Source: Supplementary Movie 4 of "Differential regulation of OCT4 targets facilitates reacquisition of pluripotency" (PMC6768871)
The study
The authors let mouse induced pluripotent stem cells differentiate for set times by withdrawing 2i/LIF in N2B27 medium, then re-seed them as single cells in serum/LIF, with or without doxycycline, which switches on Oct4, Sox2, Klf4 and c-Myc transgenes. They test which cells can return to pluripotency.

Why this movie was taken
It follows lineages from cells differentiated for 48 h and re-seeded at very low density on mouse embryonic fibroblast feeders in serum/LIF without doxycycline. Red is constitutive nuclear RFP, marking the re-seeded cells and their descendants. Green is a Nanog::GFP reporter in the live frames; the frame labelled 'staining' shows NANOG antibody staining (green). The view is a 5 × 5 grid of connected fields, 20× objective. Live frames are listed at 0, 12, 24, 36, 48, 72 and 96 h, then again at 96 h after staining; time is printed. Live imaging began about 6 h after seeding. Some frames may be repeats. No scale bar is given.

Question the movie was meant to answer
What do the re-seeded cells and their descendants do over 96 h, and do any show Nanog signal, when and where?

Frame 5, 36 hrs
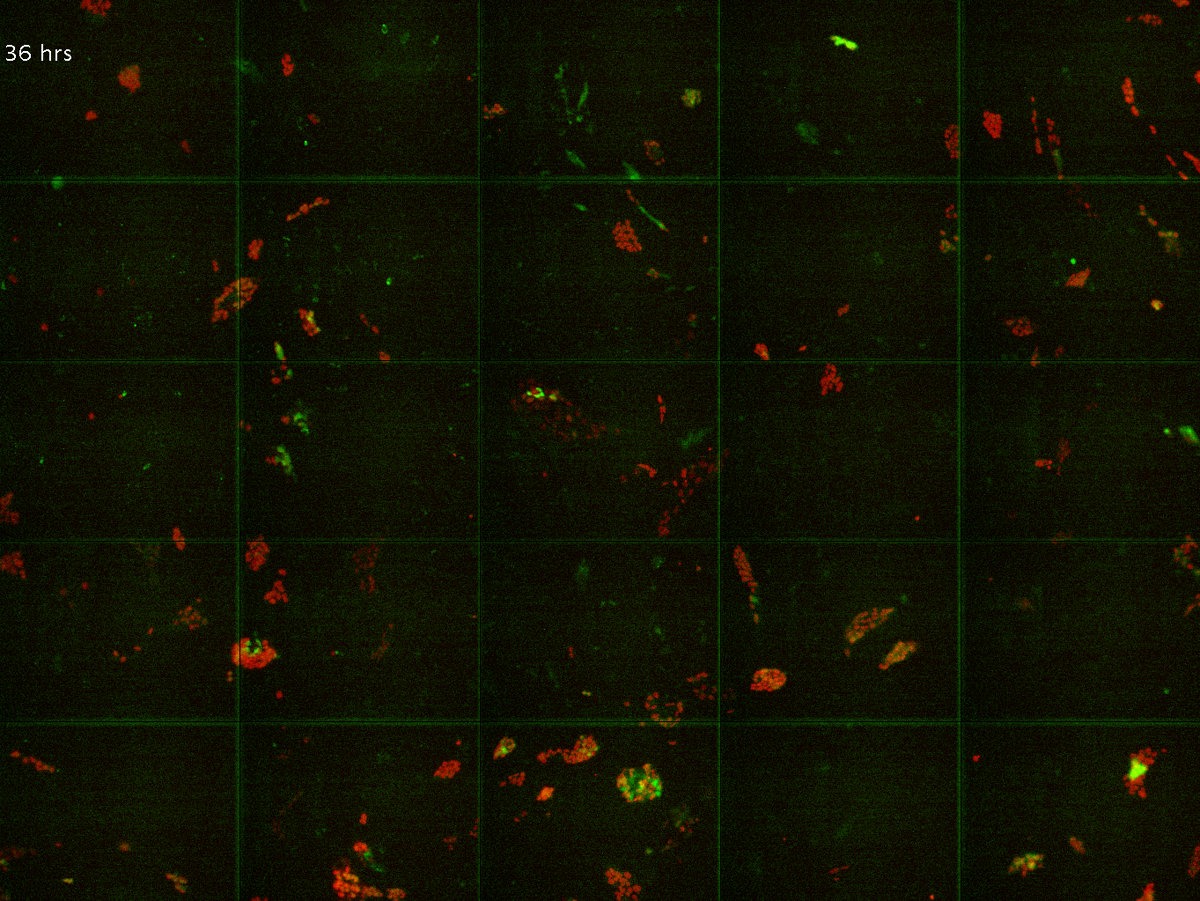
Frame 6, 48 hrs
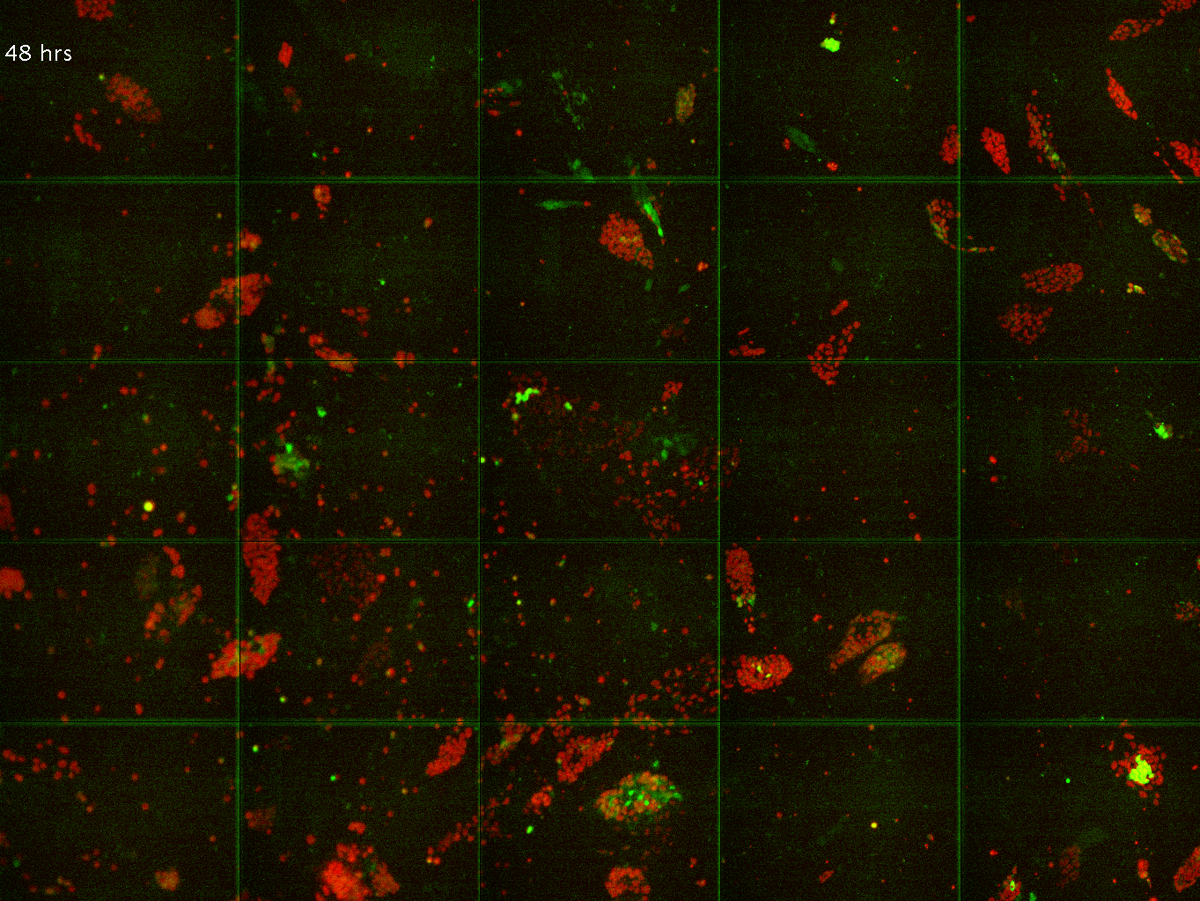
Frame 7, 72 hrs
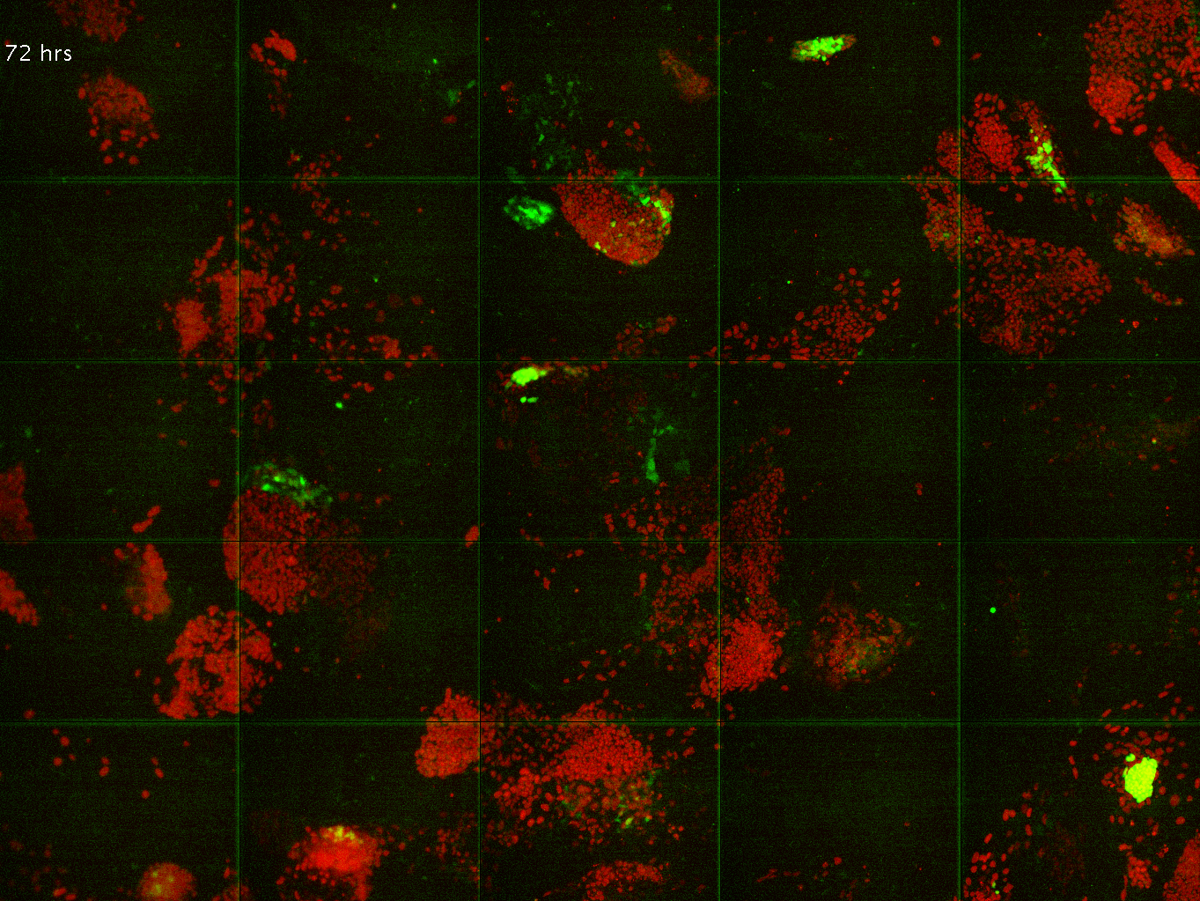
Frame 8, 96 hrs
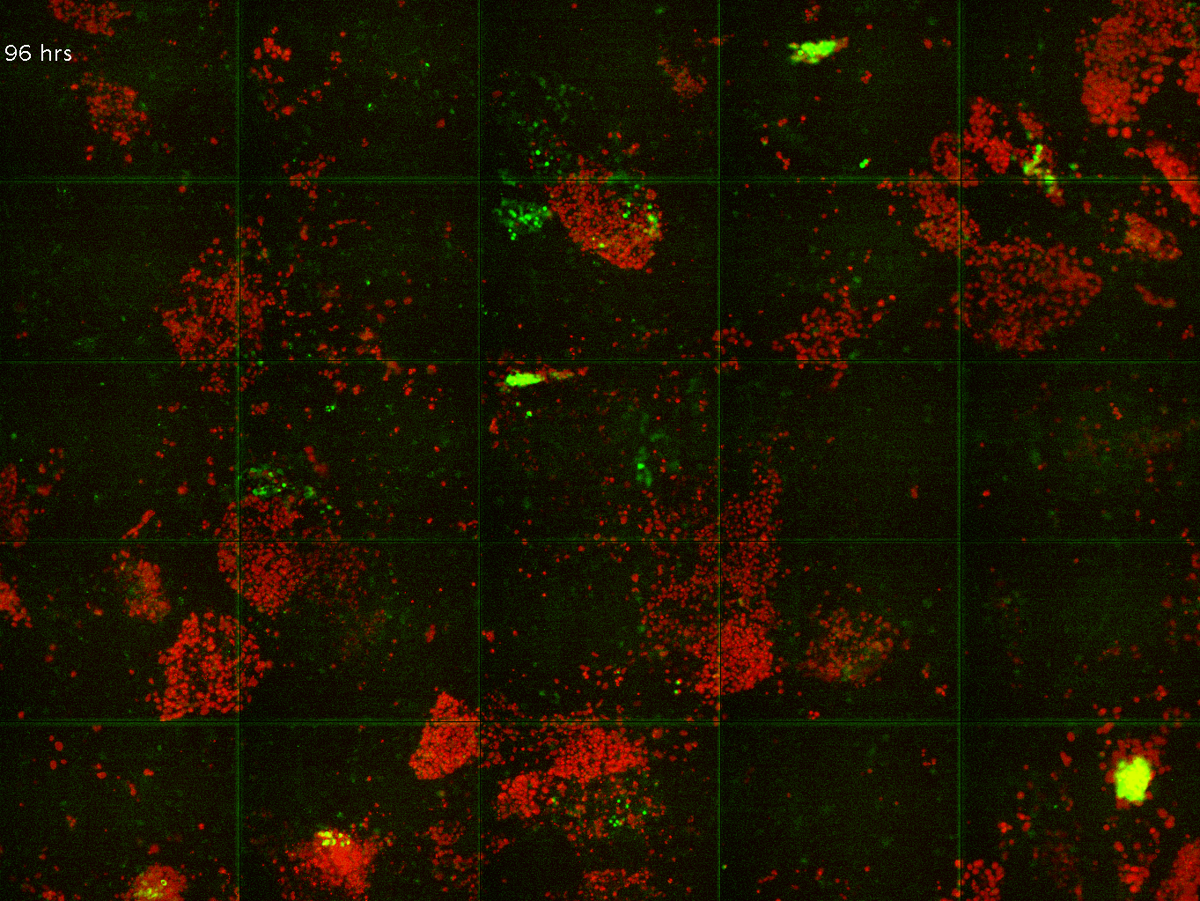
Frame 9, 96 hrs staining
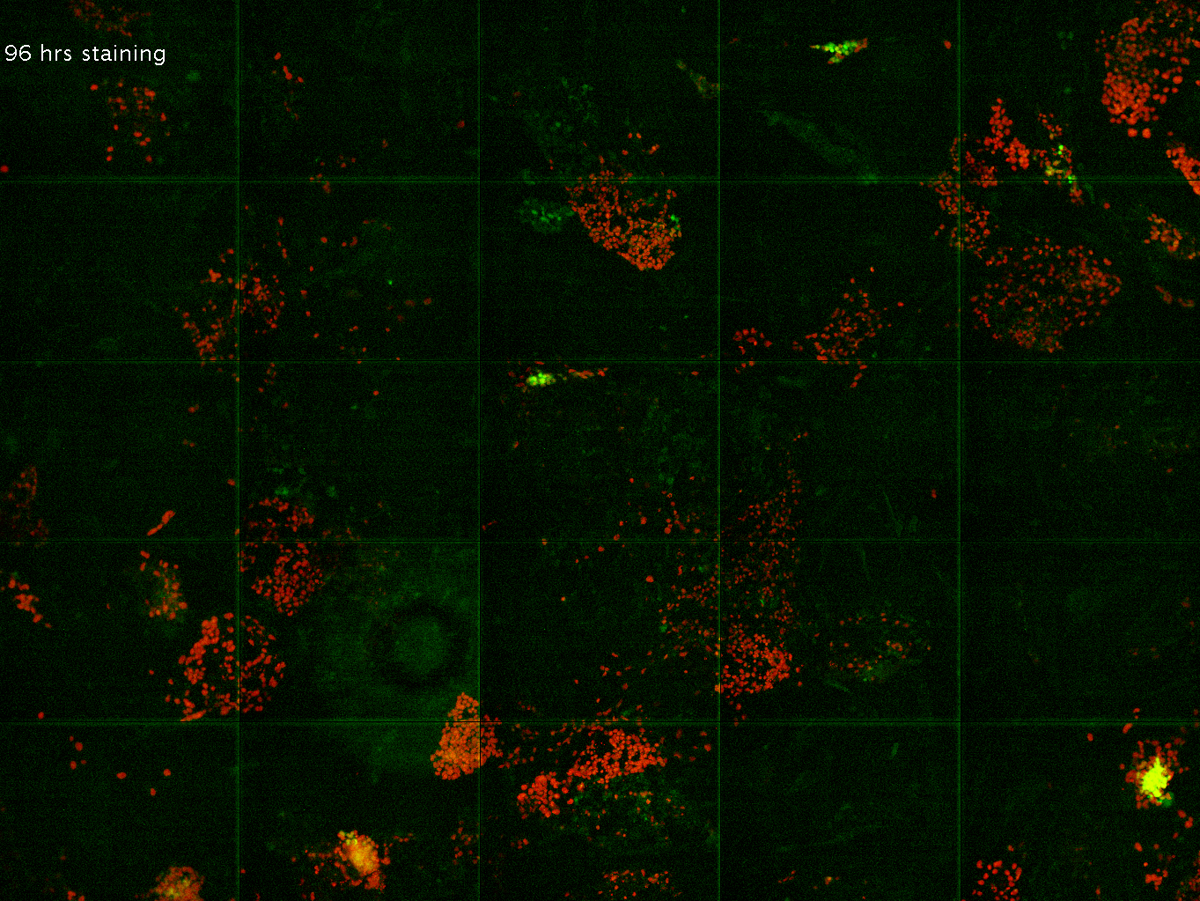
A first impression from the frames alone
A streak of Nanog reporter spreads through a Nanog-low lineage within 24 h, then breaks up. Seen: only a few GFP-positive cells at 48 h, a long bright streak at 72 h, separate dimmer pieces at 96 h, and NANOG stain in only part of it. Inference: if the gain exceeds what a few cells could produce in 24 h, several cells must have switched on along the streak, suggesting coordinated or inherited readiness rather than one rare reactivation. The partial loss suggests a metastable Nanog state; fluctuating Nanog in serum/LIF is known from other work. Cell counts are not available, and elongation of a compact group or incoming cells could look similar.

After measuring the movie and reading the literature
Dim Nanog cells multiply and brighten, then partly fade
In one mixed group of cells that had begun to differentiate, about eight faintly glowing nuclei became about 25 brighter ones in a day, a rise that division plus brightening could produce without dark neighbours switching on together, although no cell could be followed to prove it.

Few mouse pluripotent cells left to differentiate for two days regain Nanog when returned to serum/LIF without reprogramming factors. The first reader picked one elongated group in which a Nanog reporter seemed to spread through a dark lineage in a day and then break up, and suggested coordinated readiness followed by metastable loss.

What cannot be tested comes first. With 24 h between frames, no cell can be followed, so neither inheritance nor activation of neighbours can be shown. Nor is the group clearly one clone: two rows and a string of faint nuclei at 36 h have become one mass by 48 h, and the authors say lineages merge.

The rise itself is seen. With background constant, reporter signal grew 8.2-fold from 48 to 72 h: 3.7-fold in area, 2.2-fold in brightness. But faint GFP was there at 24-36 h. Positive nuclei went from 8 of 30 to 25 of 60, a 3.1-fold rise, and 2.7- to 4.0-fold over sixteen choices of box and detector. Three neighbouring areas grew 2.9-3.4, 3.2-3.4 and 4.6-5.4-fold. So the gain is no more than division could produce, which was the first reader's own condition for inferring that several cells switched on.

One measurement goes the other way. The group's own nuclei only doubled, so the positive share rose in all sixteen settings, significantly in two. Faster growth of positives, loss or undercounting of negatives, or a few recruits would each explain that. I therefore hold the division-and-brightening reading at about 0.6.

The 96 h break-up is seen but has no established cause. Integrated GFP fell 36%, red area 24%, and nuclei from 60 to 39. The positive share did not fall significantly in any setting, so cell loss or dispersal may explain much. Some dimming probably remains, since three other large GFP+ clones held steady. The stain overlaps the remaining GFP but may include residual reporter.

The pattern is not unique: 3 of 21 GFP+ regions in this movie rose at least 8-fold and 10 of 21 fell by 96 h. Mixed colonies are visible in Movies 2 and 3.

The source paper already defines and plots mixed colonies and the onset and plateau of the reporter, while Fig. 1 gives only fixed counts. Regain of Nanog by Nanog-low cells and kin influence on state are published. What is left is one uncounted example of a known class. Denser imaging with traced nuclei could decide between division and activation.

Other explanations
1) Some activation of dark neighbours: for, share up from 8 of 30 to 25 of 60 and positives lie together; against, p < 0.05 in only 2 of 16 settings and growth is within that of neighbouring areas. About 0.3 for some recruitment; about 0.07 for coordinated activation, which no measurement here tests.
2) Merging or incoming GFP+ cells: for, several rows join between 36 and 48 h and the authors state that lineages merge; against, no separate bright GFP+ colony seen beside it at 48 h. About 0.15 as a contributor.
3) Metastable loss of Nanog at 72-96 h: for, integrated GFP falls 36% while 3 of 3 other large GFP+ clones stay near constant (196 to 191, 144 to 142, 105 to 101); core share 24 of 41 to 12 of 29; against, not significant (p 0.19-0.34 in core) and nuclei are lost too. About 0.3 for a partial contribution.
4) Imaging artefact: gain excluded; red sharpness near this cluster equal at 72 and 96 h (0.181, 0.180), which speaks against a focus change, though a cruder index in neighbours fell 0.258 to 0.225. The seam hides 4-8 nuclei. Under 0.05 for the rise; about 0.2 as contributor to the drop.
5) Stain frame partly residual GFP: Methods name an Alexa 488 secondary for the colony assays; that for lineage tracking is not stated in the passage. So stain is not clearly independent of reporter (inference).

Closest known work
Nearest: PMC6768871 (source; passages and figures opened): same movie, mixed lineages classified and field-level onset plotted. Left as new: only the within-group count (8 of 30, 25 of 60, 15 of 39) and late dimming of one group.
PMC2700273 (Kalmar 2009, passages opened): sorted Nanog-GFP-negative single ES cells can form colonies (16 of 84) that mostly regain the two-peak profile; differs in being steady-state cells rather than cells re-seeded after 48 h of differentiation.
PMC8353490 (Udomlumleart 2021, passages opened): ES lineages show non-Markovian Nanog/Sox2 state changes with kin influence, a precedent for 'inherited readiness'; differs in lineage-level state fractions over days, no 2i withdrawal.
PMC5833898 (Nakamura 2018, abstract and opening read): Nanog-GFP more alike in sisters than non-sisters in maintenance medium, not in differentiation medium; concerns loss, not regain.
PMC5399622 (Kalkan 2017, search result only): asynchronous exit after 2i release.

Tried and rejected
Display rescaling as cause of the rise: rejected. Duplicate frames in the main movie: none. A drop at 96 h in all GFP+ clones: not seen in 3 of 3 other large ones, though 10 of 21 regions did fall. A single high threshold as evidence of recruitment: rejected because it confuses brightening with new positives. Box and detector choice: retested in 16 settings; this weakened my first statement that growth simply matches neighbours, since the group itself only doubled and the third neighbour grew 4.6-5.4x. Limits: crowded or overlapping nuclei are undercounted at 72 h; region matching in a check is approximate because fields shift by a few pixels and colonies merge.

